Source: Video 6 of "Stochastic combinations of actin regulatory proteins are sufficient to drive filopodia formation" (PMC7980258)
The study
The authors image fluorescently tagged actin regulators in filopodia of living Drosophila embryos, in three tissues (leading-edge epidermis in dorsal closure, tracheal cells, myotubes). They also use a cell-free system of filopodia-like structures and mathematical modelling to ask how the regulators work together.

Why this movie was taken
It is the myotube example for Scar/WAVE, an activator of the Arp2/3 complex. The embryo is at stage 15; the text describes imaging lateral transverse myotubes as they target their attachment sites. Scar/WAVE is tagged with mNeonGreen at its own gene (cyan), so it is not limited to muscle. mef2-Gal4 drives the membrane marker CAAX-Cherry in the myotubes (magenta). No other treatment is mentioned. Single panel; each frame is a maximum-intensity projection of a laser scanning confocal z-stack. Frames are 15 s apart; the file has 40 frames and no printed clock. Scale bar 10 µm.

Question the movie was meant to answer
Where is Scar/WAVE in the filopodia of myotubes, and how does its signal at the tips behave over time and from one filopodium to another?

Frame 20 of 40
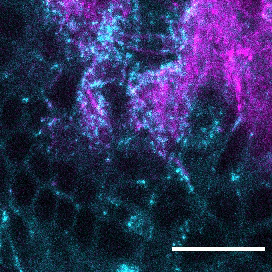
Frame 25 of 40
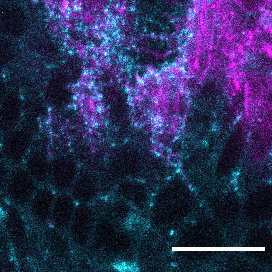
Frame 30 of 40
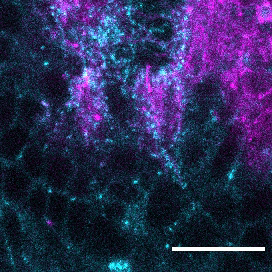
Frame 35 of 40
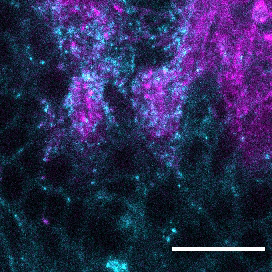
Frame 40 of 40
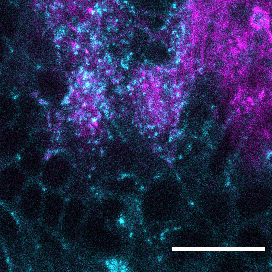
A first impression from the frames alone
An isolated CAAX-Cherry spot far ahead of the myotube persists for minutes and seems to lose its Scar. A compact Cherry spot becomes clear around frames 25-26 well ahead of any visible lobe. It looks co-labelled with Scar at about frames 27-29, is mainly Cherry at about frames 30-34, and fades by about frame 36. It has no visible connection to the muscle. A similar isolated spot nearer the lobe is present around frames 16-20. The notes do not mention either. The later spot could be the end of an extremely thin filopodium, in which case visible filopodium lengths are underestimates and tip Scar is lost while the tip stays put. It could also be a membrane fragment left or shed after retraction, or labelled material taken up by another cell.

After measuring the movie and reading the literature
A stray muscle-membrane spot, probably a filopodium piece
In one movie, a tiny fleck of muscle membrane sits about 7-8 µm from the visible muscle for three minutes, loses the Scar signal beside it after about a minute, and then vanishes; it may be a piece of a filopodium running mostly outside the imaged slices, but this was not tested.

What cannot be settled comes first. This is one event in one projected movie; z-stacks, photobleaching and a no-driver control are missing, and the one test that could tie the spot to the muscle found no thread.

The spot itself is real. In 12 of 12 frames (25-36, three minutes) a compact speck of muscle-membrane marker stands 17-36 SD above background, about 7-8 µm beyond the visible muscle edge. It ends abruptly: Cherry is 73, 40 and 4 in frames 35-37. A dimmer speck lies 2.3 µm to its left one frame before it appears, so it may have slid in from the left rather than from the lobe above.

Scar at the spot is 34-54 units in frames 25-29 and 3-11 in frames 30-33, while Cherry is unchanged (66 to 67). Whether that Scar belongs to the muscle is less certain. Every cell carries the tag. Of 168 other positions, 2 were as bright in Scar early on and 1 fell by a similar or larger amount, the largest fall exceeding the spot's own. The colours do overlap within 0.25 µm in frames 25-29 and begin together. Two earlier isolated spots, in frames 1-11 and 16-20, show no clear Scar loss, so the loss is seen in 1 of 3.

A straight, in-focus thread would have been detected at about 2% of the spot's brightness and is absent. This argues against a very thin filopodium lying in the plane but not against one dipping out of it. In the one matching movie, with the same muscle driver, an isolated spot lasts 15 frames and a thin rod grows several micrometres with no visible body at one end; its gap to a cell is smaller, about 2 µm. Stacks of this kind are a few micrometres deep and the paper's tracing expects fragments. I therefore favour a filopodium piece seen through a thin slice, at about 55%, as inference. A shed fragment, uptake by another cell and a separate muscle cell remain possible.

The nearest known result is in the source paper: Fig. 1G shows Scar leaving myotube tips before retraction. What remains new is one detached-looking spot that does something similar. It is not mentioned in the paper, and I found no published match. The caution is modest: without the z-stacks, this spot is evidence neither for shed material nor for longer filopodia.

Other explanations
(1) Shed or retained membrane fragment, 15%. For: no thread, nearly stationary, abrupt loss. Against: no break-off seen; it appears already isolated. (2) Material taken up by a neighbour or hemocyte, 12%. For: stable Cherry with Scar loss suits a Scar-rich uptake cup, or acid quenching of mNeonGreen but not mCherry (general knowledge, untested). Against: rod of steady tilt, gone in two frames; diffuse moving magenta puncta in V2, which I read as possible uptake, look different. (3) Part of another mef2-positive cell in another plane, 8%; thin stacks leave it open. (4) Autofluorescence, 5%; no no-Gal4 movie here. (5) Noise, hot pixel, bleed-through or compression, under 3%; 12 frames at 17-36 SD, leak subtracted. Separately, for the Scar part only: (6) Scar of an adjacent cell coincided, about 35%, since all cells carry the tag and at least one other tissue position lost more Scar in the same frames. Against: 0.09-0.25 µm overlap and joint start with Cherry.

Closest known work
Nearest opened: PMC7980258 (source). Same: transient Scar at myotube tips while membrane persists; filopodia appear as fragments. Differs: tips are joined to visible shafts. Left as new: only one isolated spot, 7-8 µm out, losing Scar. PMC6127725 Richier 2018 (opened, passages): same muscles, shallow stacks at 15 s, adjacent muscles masking filopodia in projections; no Scar, and no isolated spot described in those passages. PMC6750930 (opened, passages): cultured macrophages leave about 30 nm membrane particles; other cell type and far smaller. PMC11081009 (opened, passages): letter on migrasomes and retraction fibres; no myotube case. Not opened, abstracts only: PMC10585809 (macrophage filopodial tip vesicles), PMC4256407 (filopodia and endocytosis in Drosophila myoblast fusion).

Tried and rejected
Thread search to the lobe: none, with 2-unit injection detected. Of four hand-placed visible-filopodium controls, one scored 23 and three 1.9, -9.1 and -6.4 (probably misplaced), so only the injection serves as control; curved, moving or out-of-plane threads are not excluded. An earlier version gave 1.99 at 210°, probably contaminated by the rod. Isolated-blob detector on V2 and V4 (91 and 533 hits) returned many frame-edge pieces and is not specific, so not used. Sudden focus jump: frame-to-frame correlation shows no break at frames 29-30 or 36-37; smooth z-drift not excluded. Lifetimes of bright Scar spots in non-muscle tissue were not measured, so the Scar-coincidence rival stays open. Gradual fade by frame 36: rejected. Wider under-measurement of filopodium lengths: not shown by one spot.

